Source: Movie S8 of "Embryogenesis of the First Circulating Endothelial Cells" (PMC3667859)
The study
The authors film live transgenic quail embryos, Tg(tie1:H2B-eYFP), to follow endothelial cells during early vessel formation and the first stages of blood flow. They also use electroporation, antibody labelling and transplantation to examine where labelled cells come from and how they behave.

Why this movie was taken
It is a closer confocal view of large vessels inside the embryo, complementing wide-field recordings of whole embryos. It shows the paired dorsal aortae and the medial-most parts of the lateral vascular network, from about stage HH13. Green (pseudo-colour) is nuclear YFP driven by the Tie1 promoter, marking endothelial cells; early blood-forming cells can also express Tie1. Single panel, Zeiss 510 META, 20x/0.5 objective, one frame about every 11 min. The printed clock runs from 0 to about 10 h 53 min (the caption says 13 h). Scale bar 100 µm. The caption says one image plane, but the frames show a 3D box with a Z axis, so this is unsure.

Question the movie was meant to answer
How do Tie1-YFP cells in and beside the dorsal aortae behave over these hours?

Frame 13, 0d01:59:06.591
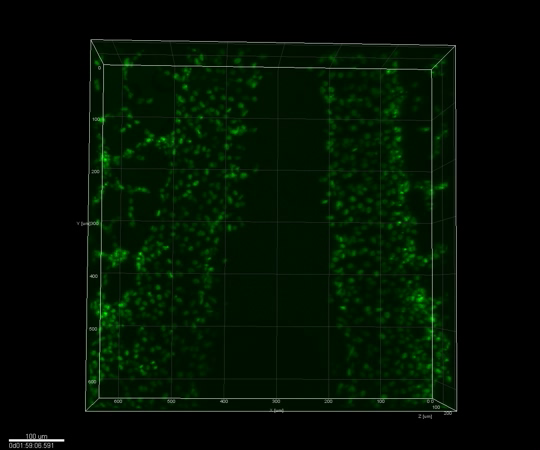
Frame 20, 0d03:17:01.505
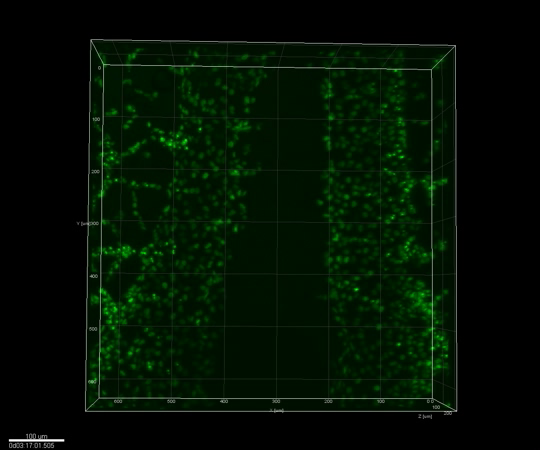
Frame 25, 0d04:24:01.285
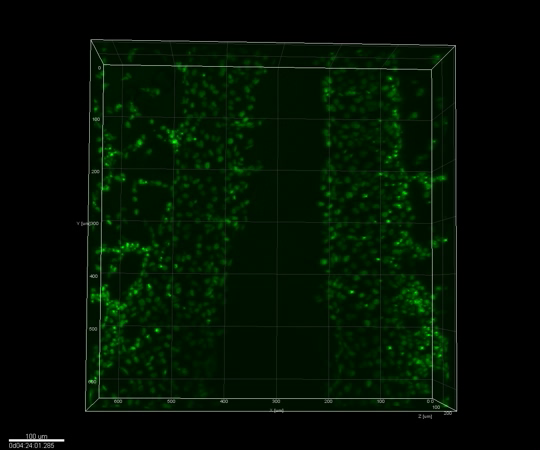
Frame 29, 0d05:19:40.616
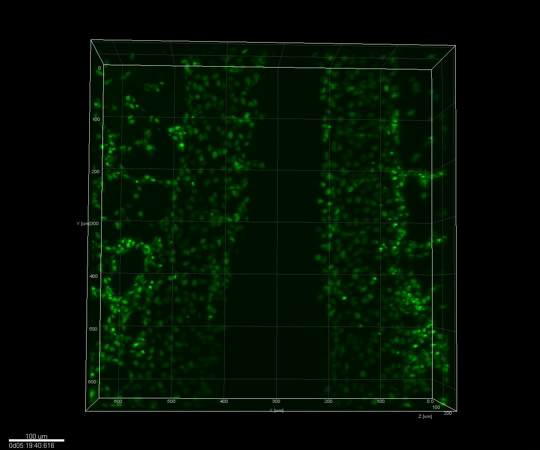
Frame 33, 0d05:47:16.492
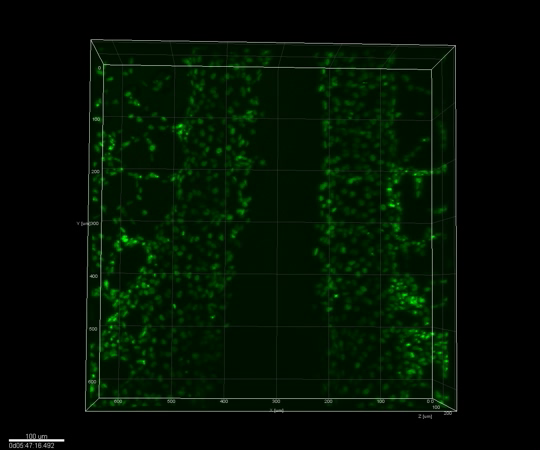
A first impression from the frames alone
A transient population of small, bright, compact Tie1 nuclei scatters over the aorta, then collects on the plexus side. Small bright nuclei form a file over the aortic edge by about frames 12-20, loosen into a scatter around frames 22-27 and thin out. A compact cluster then appears at the cord's lateral end (frames 33-39) and disperses. Neighbouring wall nuclei can mostly be matched between frames but many of these cannot. They may be loosely attached endothelial or blood-forming cells moving to and fro under weak, changing flow. Dividing cells also look compact with an H2B reporter, and the two clusters have not been shown to be the same cells.

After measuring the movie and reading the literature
Loose bright vessel cells creep along the aorta
At one place where a side vessel joins the embryonic aorta, compact bright cells build up for a few hours and drift slowly the opposite way to the wall cells around them, which fits the shedding and rolling of vessel cells that the source paper already describes.

What cannot be tested comes first: this movie has no usable depth, lumen tracer, flow record or lineage, mitosis or death marker, and the results below come from one junction in one embryo.

The first reader saw small bright nuclei gather at the left aorta's junction with its plexus, scatter, and collect on the plexus side. The gathering and scatter are there. Against the local nuclei the compact class rises from about two per frame to eleven at frames 22-28 and falls to three; an absolute threshold shows the rise but only a weak fall. It starts before frame 9, as a tethered knot of tiny dots, and by frames 20-28 the file has broken into singles and turning doublets.

The cells are not generally untraceable: 169 of 202 match over 5.3-min steps, against 11% by chance, and the clock hides gaps of about 40 min. Their speed is that of wall nuclei. Their direction differs: about 27 of 34 tracks drift down the image relative to nearby wall, by a median of about 1 um per step. Before wall subtraction they move down in only three of five bursts, and there is a smaller drift toward the plexus. Wall nuclei drift up, in keeping with Sato and colleagues, who saw wall cells of this line move towards the heart against flow. Downstream creep of loose cells is the natural reading, but different wall layers could also drift differently.

The lateral cluster more likely comes from the cord itself. Bright signal leaves the medial half as it appears in the lateral half over frames 32-34, with total area nearly kept. The number of compact peaks barely changes, and the later loss is partly gradual, ending in a drop at frame 40 with a bar at the frame edge. Outward movement of a clump fits; a contribution from aortic cells is not excluded.

Identity is open. Mitosis makes these nuclei small and bright and may explain some doublets; the early knot could be dying cells.

The source paper already says cells slough from the aortae in the first half of this movie, roll and are swept off, and that clumps jump and disperse. Figures 3 and 6 show clumps and rounding cells in other movies. S10 shows a similar creeping nucleus by eye; no other movie gave a measured repeat, and S9 went the other way in a confounded test. So this is mainly reported behaviour, with a time course and a relative drift added.

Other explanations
1. Mitotic and newly divided cells, about 18% as main cause, probable for some doublets. For: Sato 2010 (PMC2939056) reports that these nuclei shrink and brighten in mitosis, with signal doubled in G2/early M; my ratio is about 2. Against: clustering at one junction, drift, some spots compact through a 27-min run. No mitosis scoring was possible.
2. Wall nuclei in another layer or at the edge, seen edge-on in the projection, with layer-specific drift, about 10%. For: Sato reports that ventral and dorsal walls move differently; compact spots are common at edges and in the caudal and plexus regions. Against: turning doublets and loosening of the file.
3. Dying cells or fragments, about 5% as main cause. For: the multi-dot knot at frames 1-8. Against: compact spots carry at least wall-level signal, though selected bright.
4. Duplicate spots from motion during the stack, about 2% as the whole story.
5. The reader's to-and-fro traffic ending in lateral collection: not supported, not excluded. For: the small drift toward the plexus. Against: the lateral rise mirrors the loss in the medial cord.

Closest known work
PMC3667859 (opened): same movie and same explanation; no counts or direction. PMC2939056, Sato 2010 (opened in passages): same reporter; wall cells move rostrally against flow, mitotic nuclei shrink and brighten; no loose compact class in the passages read. Left as new: a time course and a relative drift at one junction. PMC3195083 (search result only, not opened): origin of circulating endothelial cells.

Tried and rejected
Failed matching as a sign of flow: rejected, 169/202 match. Speed as a discriminator: failed, compact and wall both 2.6 um per step at the 6-px limit. Whole-field brightening: rejected. Specificity to the junction: not shown; plexus and caudal regions always hold many compact spots, upper right aorta also peaks at frames 22-28 (10.9 to 27.9), mostly along a dense edge, upper left rises again at the end. S9 tracking: confounded and contrary. Not run: the drift test at the right-side junction or in another movie.

